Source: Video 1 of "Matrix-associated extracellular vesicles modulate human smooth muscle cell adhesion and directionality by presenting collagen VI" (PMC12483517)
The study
The authors culture primary human aortic vascular smooth muscle cells and ask how the surrounding matrix, particularly fibronectin, relates to the release of small extracellular vesicles, and how such vesicles relate to cell adhesion and migration. One part tests whether regulators of the actin cytoskeleton have a role in vesicle release.

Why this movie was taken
It belongs to the part on actin, as live imaging of an actin regulator together with actin itself. Cells were co-transfected with ARPC2-GFP (green, a subunit of the Arp2/3 complex, which nucleates branched actin) and F-tractin-RFP (red, a marker of filamentous actin); overlap looks yellow. No drug treatment is mentioned. Single panel, spinning-disk confocal, about 24 h after transfection. The general live-imaging method gives one image per minute for 20 min on fibronectin-coated glass, but it is unsure that this applies here; no clock is printed. Scale bar 5 µm according to the video caption (the legend of the matching still figure says 10 µm).

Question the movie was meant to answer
Where are the Arp2/3 complex and F-actin found in a living smooth muscle cell, and how do their distributions change over time?

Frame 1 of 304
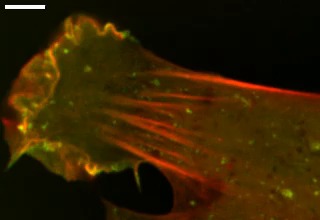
This aortic smooth muscle cell is polarised, with two actin systems in different places: a broad, fan-shaped protrusion rimmed by a branched network, and a body braced by contractile bundles. In motile cells generally, Arp2/3 binds the side of an existing filament and starts a daughter branch; the growing network pushes the membrane outward, while linear stress fibres, bundled with myosin II, pull against matrix adhesions.

Here ARPC2 and F-tractin coincide along the folded rim and in curved ridges just behind it, which are probably ruffles, where lamellipodium has lifted and folded back. The stress fibres carry strong F-tractin but little ARPC2, as expected of unbranched bundles; they fan into the base of the protrusion, and the thickest follows the cell's smooth, concave side, suggesting an edge under tension. A thin spike beside the notch could be a filopodium or a retraction fibre.

ARPC2 also marks scattered puncta in the body and protrusion, many with little F-tractin. These could be endosomes carrying Arp2/3, the compartment that makes them relevant to vesicle release, but small actin patches or aggregates of the overexpressed fusion protein remain possible. The movie can test whether rim and puncta turn over or travel; one frame cannot tell whether the rim is advancing or withdrawing.

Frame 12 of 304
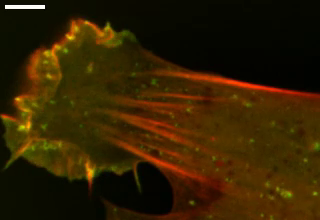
The rim is remodelling while the contractile body holds still, so branched actin is being rebuilt locally and not across the whole cell. On the outer flank, the thin sheet beyond the curved ridge narrows as its edge draws inward, blurring as it goes. It is probably lifting and folding back, though filament disassembly or a shift out of the focal plane could contribute. The lower part of the ridge fades, while ARPC2 and F-tractin stay together in the sharpened folds beside it. At the upper corner, an ARPC2-rich fold widens.

On the lower edge, a spike emerges from a bright node, reaching into previously empty space. ARPC2 is strong at its base and F-tractin extends to its tip, as expected if filaments from a branched network were bundled into a filopodium; a ruffle seen edge-on remains possible. The spike beside the notch barely changes, which fits an anchored retraction fibre better.

Stress fibres keep their positions, as do several puncta near the rim, suggesting that these puncta are tethered or slow.

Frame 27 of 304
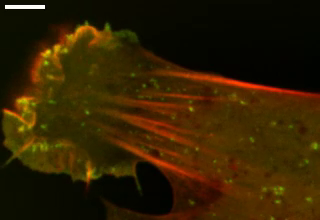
The rim is folding back at its upper corner and outer flank, while the stress fibres behind it hold their course. At the upper corner, the jagged fold draws inward by about a micrometre and smooths into an arch. ARPC2 and F-tractin stay together along it, so the branched network is being reshaped and not simply lost. Late in the interval, a blurred F-tractin haze appears outside the adjoining flank, as expected if ruffling membrane has lifted out of focus; this favours folding over disassembly alone there.

On the outer flank, the inner ridge shortens and ARPC2 gathers in spots near the edge. The lower sheet roughly holds its extent, so the rim's sectors behave independently. Its spike thins without lengthening, so it has not shown sustained filopodial growth.

ARPC2 puncta in the body regroup, including the large cluster, while several near the rim stay put. This fits mobile endosomes in the body better than fixed aggregates, though patches forming and dissolving could look similar.

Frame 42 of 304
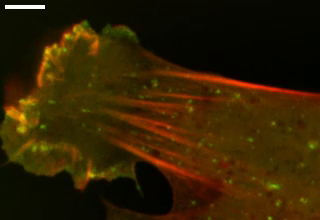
The rim now withdraws and advances in adjacent sectors. On the upper outer flank, the F-tractin haze disappears as the edge draws in by less than a micrometre and sharpens into a straighter band. The lifted ruffle has probably settled back or collapsed into the cortex. Just below, the thin angled ridge thickens into a broad band and new haze appears outside it late in the interval, suggesting that this sector is now lifting.

Protrusion appears elsewhere. Beside the upper corner, a small ARPC2-rich lobe widens and moves outward, gaining a faint F-tractin edge, which fits Arp2/3-driven lamellipodial growth. Its weak F-tractin may reflect sparse filaments or uneven probe binding. On the lower edge, membrane fills in beside the spike to form a small lobe, so the spike looks more like part of a local protrusion than a lone filopodium.

The large ARPC2 cluster in the body condenses, while puncta near the rim and the stress fibres largely hold position.

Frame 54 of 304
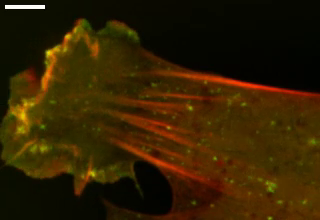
The outer flank builds a new lamellipodium in the gap between two folded rim sectors. The haze there gains a distinct outline, first as an F-tractin-rich cap, then as a thin sheet about 3 µm across with ARPC2 signal reaching its outer edge. The earlier haze was therefore probably a protrusion above the focal plane that has now spread down towards the fibronectin, rather than just the start of a fold lifting away. The bright node at its base stays put, so the new sheet extends beyond older, denser actin.

The neighbouring upper flank draws inward. Its separate ridges condense into one continuous F-tractin band reaching towards the node, probably by collapse or compaction of the folded network. The lower-edge spike advances by under a micrometre as a filled wedge, strengthening the case for local protrusion over a lone filopodium.

In the body, the large ARPC2 cluster loosens into several puncta, arguing against a single solid aggregate and fitting grouped endosomes, though without a membrane marker that remains a guess. Stress fibres hold position.

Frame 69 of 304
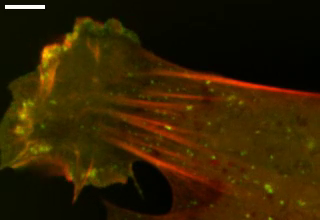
The lower outer rim abruptly gives up its sheet while neighbouring sectors keep building. Late in the interval, the lobe between the outer tip and the spike draws in by up to 2 µm, leaving a concave, F-tractin-rich edge with blurred signal outside it. That fits membrane lifting and folding back better than disassembly alone. The ends of the arc hold, probably at adhesions, and the spike between lobes slims while its tip moves out by about 1 µm. It may now combine bundled growth with narrowing as the adjacent sheet withdraws.

On the upper flank, the compact F-tractin band opens into two strands with ARPC2 spots between them, and its upper end swells outward with an F-tractin rim. The compaction was therefore temporary. The newer outer lamellipodium persists as its inner haze clears, supporting settling onto the substrate, and ARPC2-containing rim closes the gap at the upper corner.

The large ARPC2 cluster condenses again, consistent with reversible clustering of puncta. Stress fibres still hold position.

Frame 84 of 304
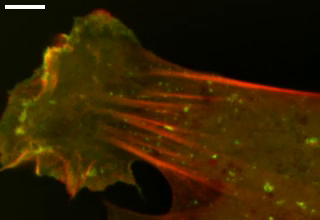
The lower rim rebuilds about half of the sheet it had just given up. The blurred signal outside the concave edge first gathers into a rounded F-tractin-rich lobe, then resolves into a thin, straight-edged sheet with ARPC2 along its front. The sheet regains its former depth over about 4 µm beside the spike, bounded by a short F-actin rib; from the rib to the outer tip the edge stays concave. This repeats the sequence on the outer flank, so the haze I read as membrane folding back was, at least by its end, more likely a raised protrusion that came down onto the glass. The old edge persists behind the new sheet as an F-tractin arc, and the neighbouring spike broadens at its base.

At the upper corner, separate lobes merge and advance by 1–2 µm, ending with an F-tractin cap. A similar cap emerges outside the upper flank, possibly the next raised protrusion. The outer node loses F-tractin more than ARPC2, perhaps because older filaments are disassembling behind the newer sheet. Stress fibres still hold, so this turnover remains peripheral.

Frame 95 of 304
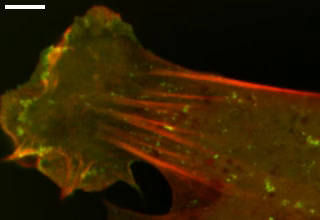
The rim loses one patch of sheet while its neighbours consolidate. Between the newer outer lamellipodium and the pointed outer tip, ARPC2 and F-tractin blur and separate at the margin, then the edge quickly draws inward, leaving a concave, F-tractin-rich border. Blur comes before withdrawal here, so it can mark lifting as well as a sheet about to settle; the edge of the field hides part of this event. The tip stays out as F-actin strands converge on it, probably because it is held by an adhesion. Late in the interval, faint F-tractin haze appears just below it, perhaps the next raised protrusion.

The rebuilt lower sheet fills its jagged front and webs the neighbouring spike, whose tip sweeps sideways by about 1 µm. On the upper flank, the F-tractin cap merges into the edge, and a thin ARPC2-rich sheet emerges beyond the older band, consistent with new branching ahead of compacted actin. The upper corner broadens.

The old outer node breaks into ARPC2 spots, supporting continued F-actin loss there. Stress fibres hold.

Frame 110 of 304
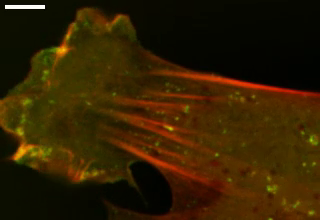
The lower rim fills a gap beneath the outer tip, then pulls back along most of its front. The F-tractin haze under the tip becomes a sheet continuous with its neighbour, as expected of a raised protrusion that settles, and ARPC2 later marks its margin. ARPC2 extending beyond F-tractin would fit fresh branching, although the channels could separate if a moving edge was recorded sequentially.

Late in the interval, the neighbouring sheet blurs and withdraws, its spike shortening by about 2 µm as the F-actin ribs crowd at its base. This again fits lifting and folding. The outer tip also retracts by about 1 µm into a dense ARPC2–F-actin wedge, so any adhesion holding it was temporary.

The strand beside the notch pushes its free tip about 1 µm farther across the gap. That fits a growing filopodium better than the anchored retraction fibre I suggested, unless more of an existing strand has come into focus.

On the upper flank, an ARPC2-rich lobe advances by about 1 µm as the F-actin band behind compacts into a node. The upper corner splits into two lobes around an F-tractin-rich notch, probably where the edge has folded inward. Stress fibres still hold.

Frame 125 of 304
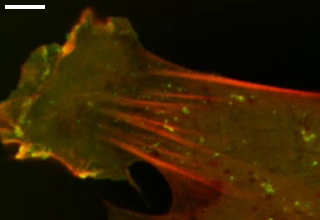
The cell is exchanging one piece of leading edge for another. Along the lower rim, the sheet between the outer wedge and the F-actin ribs finishes withdrawing, by up to about 2 µm. Its ARPC2-rich fringe under the wedge is lost late, as ARPC2 and F-tractin compact into a dense bar and a taut-looking, F-tractin-rich concave edge. This fits folding and compaction, probably with myosin-driven tension.

Just above the wedge, the earlier concave gap fills: F-tractin haze appears first, then a sharply outlined sheet, later crossed by F-actin ribs. This repeats the raised-then-settling sequence. ARPC2 spots stay along the old margin behind it, so they did not simply ride forward with the edge.

On the upper flank, the ARPC2-rich lobe spreads outward by over 1 µm while the F-tractin node behind thickens. At the upper corner, one lobe narrows into an F-tractin-rich peak as its neighbour broadens toward the notch. Body puncta regroup again; stress fibres hold.

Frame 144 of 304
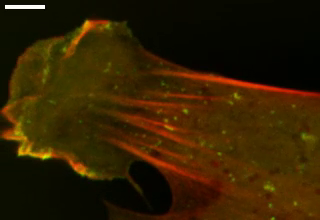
The cell consolidates its upper flank into one broad lamellipodium while giving up sheet on either side. There the margin advances steadily by about 1 µm, and its separate lobes merge into a smooth convex front that bridges toward the F-tractin node. ARPC2 now lies diffusely through the sheet behind a thin F-tractin rim, although sequential recording could exaggerate that separation. The older ARPC2 spots stay behind, again suggesting new assembly ahead of a remnant network. The node itself stretches into a slimmer oblique band.

At the upper corner, the F-tractin-rich peak withdraws by about 1.5 µm and the notch closes into a flat F-actin edge, probably through folding and contraction. The sheet that recently filled the gap near the outer tip opens again, leaving a concave F-actin border between two points, so it had probably not attached lastingly. On the lower rim, the ribs merge into a thick, ARPC2-fringed edge.

Body puncta keep regrouping, one cluster dimming as another tightens; stress fibres hold.

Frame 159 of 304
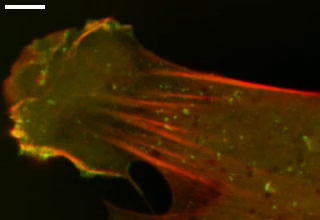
The cell keeps shifting its leading edge toward the upper flank, extending there while the outer tips and lower rim contract. The flank lamellipodium advances by just under 1 µm, and its thin F-tractin rim broadens into a band, as expected if filaments accumulate faster than they disassemble. Its upper part loses the smooth front and becomes ragged, with ARPC2-lined folds, so the merged sheet is ruffling again. The old ARPC2 spots behind it regain some F-tractin, so this remnant network can still hold or rebuild filaments.

Both outer points withdraw by about 1 µm, and the lower one compacts into a dense ARPC2–F-actin knot. Along the lower rim, the thickened edge straightens into a slim, taut-looking F-actin arc, probably under tension. ARPC2 remains outside this arc, a small ARPC2-rich flap appears, and F-tractin haze emerges late, so a new protrusion may be starting there.

At the upper corner, the node thins into an arc with ARPC2-rich membrane beyond it. Stress fibres hold.

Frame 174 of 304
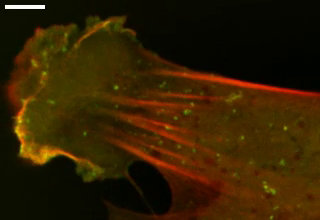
The cell starts two protrusions along its lower rim, and they end differently. The F-tractin haze there swells rapidly into a cap about 1 µm beyond the edge, probably a raised protrusion. ARPC2-rich membrane fills in behind, but the lobe then compacts into a dense ARPC2–F-actin wedge, so haze does not always settle into a thin sheet. Nearer the notch, the small ARPC2-rich flap spreads more slowly to about 1 µm and persists. The F-actin arc behind it thins and disappears toward the notch, perhaps as local tension relaxes, or as its filaments are disassembled and rebuilt as branches.

The strand growing into the notch reaches the cell's opposite arm about midway through the interval, so it now bridges the gap. It stays attached or closely apposed there, which would let it bear tension.

ARPC2-rich lobes also spread beyond the thinning arc at the upper corner. The upper flank advances by about 1 µm near that corner, while its lower part draws back by over half a micrometre and its F-tractin rim blurs. That rim may therefore have been lifting, and not just accumulating filaments as I suggested.

The outer knot opens into a finely spiked band. Body puncta regroup, while one elongated ARPC2 spot behind the rim and the stress fibres hold.

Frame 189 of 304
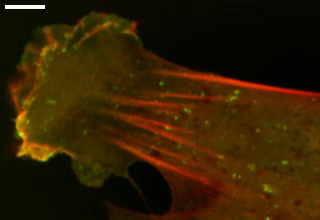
The cell dismantles part of its upper-flank lamellipodium while fusing and extending sheets on either side of it. Along the lower flank, the hazy F-tractin rim breaks into short strands. Late in the interval the margin quickly becomes scalloped and draws in by up to about 1 µm, which supports my revised reading that this rim was lifting and folding. A thin ARPC2-rich fringe now lies outside some of the folds, perhaps new branching, although a moving edge recorded sequentially could mimic that. The old ARPC2 spots behind gain F-tractin again, so this remnant network can rebuild filaments or collect folded actin.

At the upper corner, separate lobes join into one smooth, ARPC2-containing sheet that fills the notch toward the flank. Near the matrix-free notch, the persistent flap rounds out and advances by about 0.7 µm as the F-actin arc at its base shortens further, consistent with sustained branched growth. The dense outer wedge flattens while its tip pokes outward slightly. Stress fibres and the elongated ARPC2 spot hold.

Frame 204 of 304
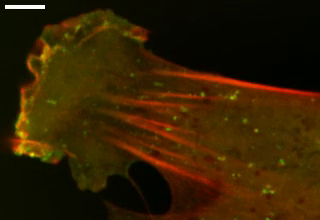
The cell finishes dismantling the mid-flank lamellipodium while membrane spreads on either side of it. The margin draws in by 1–1.5 µm, quickly at first and then slowly, and the hazy folds sharpen into a thin, scalloped F-tractin-rich cord. Its concave arcs between outward points suggest contractile tension between places still attached. Little signal lies between the cord and the older ARPC2-rich band, so the sheet there is thin or raised. The outer ARPC2 fringe vanishes without advancing, which weakens my suggestion of new branching.

At the upper corner, ARPC2-containing sheet closes the notch toward the flank behind a continuous F-tractin edge, and the far tip pushes out by over 1 µm with an F-tractin-rich front.

On the lower rim, the flap gains about another 0.7 µm and becomes lobed. An ARPC2-rich flap grows from the outer wedge toward it, and F-tractin haze extends beyond the wedge's tip, perhaps a raised protrusion. The large body cluster loosens again; stress fibres and the elongated ARPC2 spot hold.

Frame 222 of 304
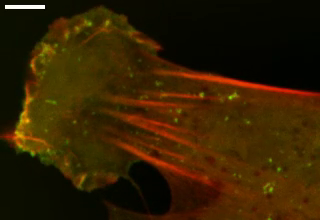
The cell joins its two lower-rim protrusions into one continuous edge, favouring lateral spread over further outward growth. The ARPC2-rich flap from the outer wedge sends an F-tractin-rich cap toward the flap near the notch; membrane fills the gap and the cap then fades, as if dense actin had dispersed into the new sheet. The notch-side flap stops advancing but widens, and a short F-actin rib and F-tractin-rich patches appear in it, probably early ruffling or bundling.

At the outer tip, the haze never becomes a sheet. It sharpens into a streak in line with the wedge's F-actin arc, so a bundled spike or retraction fibre now seems likelier than the raised protrusion I suggested.

On the mid-flank, the cord draws in by over half a micrometre and closes on the older ARPC2-rich band, while the loop above it fills with ARPC2 spots. The far tip extends by about 2 µm along the concave side. Body puncta regroup, one cluster opening into a ring; stress fibres hold.

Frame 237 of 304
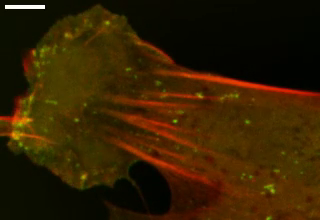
The mid-flank switches from withdrawal back to protrusion, at two sites that differ in order. Beside the outer wedge, a thin ARPC2-containing fringe first spreads outside the F-actin cord, and an F-tractin cap appears beyond it only late, consistent with branching preceding dense filament build-up at the front. Higher up, F-tractin haze comes first and swells into a cap about 1 µm out. Behind both, cord and loop lose F-tractin but leave ARPC2 spots, so older actin is again dismantled as new edge forms.

At the outer tip, haze beside the streak resolves into a sheet between two F-actin ribs, so the streak now looks like one border of a protrusion running out of view, not a lone spike or retraction fibre.

The far tip extends by over 2 µm along the concave side, its F-tractin edge joining the line of the cortical bundle. The lower flap loses its F-actin patches, probably as ruffles settle. One body cluster strings out along a stress fibre while the ring closes; stress fibres hold.

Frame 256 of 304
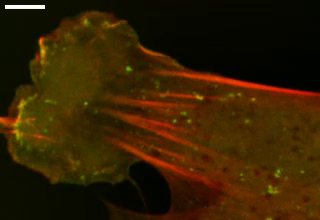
The cell's two mid-flank protrusions start alike but end differently. Beside the outer wedge, ARPC2 and F-tractin sharpen beneath the cap, then a thin sheet spreads about 1 µm beyond them and persists. This makes the cap more likely raised membrane that settled than the dense filament build-up at the front I suggested. The former margin remains behind as a continuous ARPC2–F-actin arc. Higher up, the cap shrinks and compacts into a dense bar as the edge draws in by 1–1.5 µm, probably folding back; only a thin ARPC2-containing sheet survives just below.

The lower rim fills its recess between wedge and flap, advancing steadily by about 1.5 µm, and F-tractin lines the smoother edge late. The F-actin ribs beyond the outer tip converge, perhaps as the sheet between them narrows.

The upper corner's peak flattens into scalloped lobes. Along the concave side, the far tip extends by about 1 µm while its F-tractin edge weakens and bows inward. Body puncta regroup; stress fibres and the elongated ARPC2 spot hold.

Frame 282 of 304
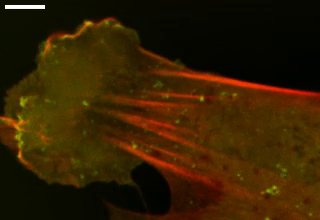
The cell shifts its protrusive activity back to the mid-flank while the upper corner and lower outer rim contract. The persistent mid-flank sheet advances steadily by over 1 µm and spreads sideways, filling the recess toward the upper flank. ARPC2 lies diffusely through it, with no strong F-tractin rim, which fits thin branched network. The former margin behind loses F-tractin and breaks into ARPC2-rich patches, so that arc was transient.

At the upper corner, hazy lobes draw in by up to about 2 µm and condense progressively into one scalloped F-tractin cord, probably through folding plus contraction. The lower outer rim similarly becomes a taut-looking F-actin edge. The ribs at the outer tip merge, supporting narrowing between them, while an F-tractin-rich sheet appears just below, perhaps a raised protrusion.

The lower flap widens into the notch. Along the concave side, the F-tractin edge thins and straightens, and a small ARPC2-containing flap appears beside the cortical bundle. One bright body punctum vanishes early; stress fibres hold.

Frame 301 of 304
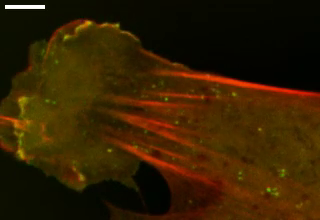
The cell reverses the upper-corner contraction by building membrane over its folded edge. F-tractin haze first bulges from the recess, quickly fills it, then sharpens into a smooth arch about 2 µm beyond the scalloped cord. This is probably another raised protrusion; the cord beneath loses F-tractin but persists as an ARPC2-rich ridge, so older folded network outlasts the edge it formed.

On the upper flank, ARPC2-containing sheet spreads steadily by over 1 µm and meets the advancing mid-flank sheet, with F-tractin accumulating at their junction. Below the outer tip, ARPC2 joins the F-tractin-rich sheet, supporting settling. The lower outer edge loses its F-actin cord, perhaps as tension relaxes, while a short ARPC2–F-actin ridge rises late nearby, probably a ruffle.

The lower flap also sends a pointed web of membrane roughly 1 µm along the strand that bridges the notch, as if the sheet were using the strand as a track.

The small flap beside the cortical bundle flattens back. One punctum behind the rim vanishes and the large body cluster loosens, while stress fibres hold to the end.

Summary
This aortic smooth muscle cell runs two actin systems side by side. At its fan-shaped front, ARPC2 and F-actin build, fold and dismantle lamellipodium sector by sector. The stress fibres and cortical bundle behind carry little ARPC2 and hold position to within a few hundredths of a micrometre, so turnover is mostly peripheral. The front in view ends only about 4% larger; about four-fifths of its starting area stays covered throughout.

Frame numbers give order only. The 304 frames hold 81 distinct images, each shown three or four times, so one image per minute would make about 80 min, not 20; the real interval is unknown. The outer flank builds a sheet by frame 54, and the lower rim loses one and rebuilds about half of it between frames 54 and 84. The upper flank merges into one broad lamellipodium by 144, then folds into a scalloped F-actin cord by 204. Lower-rim flaps grow from 159 and fuse by 222. A strand crosses the notch and reaches the opposite arm by about 170. Protrusion returns to the mid-flank from 222, and the contracted upper corner is covered by a new F-actin arch at 301.

Withdrawal usually leaves dense folds or concave edges, probably through folding plus contraction. ARPC2 puncta in the body cluster and scatter throughout.

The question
The movie answers partly. Location is clear: ARPC2 and F-actin coincide in folds and ridges at the front (frames 1, 69, 204), and ARPC2 lies diffusely in thin sheets (144, 301). On stress fibres F-tractin is about 2.2-fold and ARPC2 about 1.6-fold over nearby cytoplasm, with no ARPC2 enrichment far back on the cortical bundle. Body puncta are ARPC2-rich with only slight F-tractin.

Change is clear in outline: the rim's F-actin pattern loses almost all resemblance to itself within 20 images, while that of the stress fibres barely changes over 40. Rates are not measurable without a known interval, and distances would double if the bar is 10 µm. The channels align on still structures, so coloured fringes are not a fixed offset, but their order at moving edges is uncertain if recording was sequential. In other work, high F-tractin expression bundles actin and can impair migration (PMC11809415), so stable bundles may partly reflect the probe. Without membrane, endosome or vesicle markers and without perturbation, the movie cannot identify the puncta or link Arp2/3 to vesicle release. Endosomes that recruit Arp2/3 through WASH (PMC3380866) remain a candidate.

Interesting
1. F-tractin haze or caps often precede a thin sheet with ARPC2 (frames 42–54, 69–84, 282–301), though some collapse (159–174, 237–256). Protrusions may rise, then attach to fibronectin or fail; height is inferred from blur alone. Moderately sure. Test with fast z-stacks or TIRF, an adhesion marker such as paxillin, and varied fibronectin density.

2. ARPC2 spots and ridges remain where older edges lose F-tractin (54–95, 256–301), and some later regain it (144–198). Arp2/3 could outlast filaments and seed rebuilding, or membrane-bound or overexpressed ARPC2 may linger. The pattern is fairly sure, its meaning is not. Test with endogenously tagged ARPC2, FRAP, cortactin or coronin labelling, and CK-666.

3. The strand beside the notch starts about 3–4 µm long and pushes its free tip outward, with a jump of about 1 µm between 95 and 106, until it touches the opposite arm near 166–170; membrane then webs along its base by 301. This favours a growing filopodium guiding the flap over my anchored retraction fibre, although an existing strand tilting into focus is not excluded. Moderately sure of the advance, less of its cause. Test with z-stacks, a membrane dye, fascin or myosin X labelling, and laser cutting.

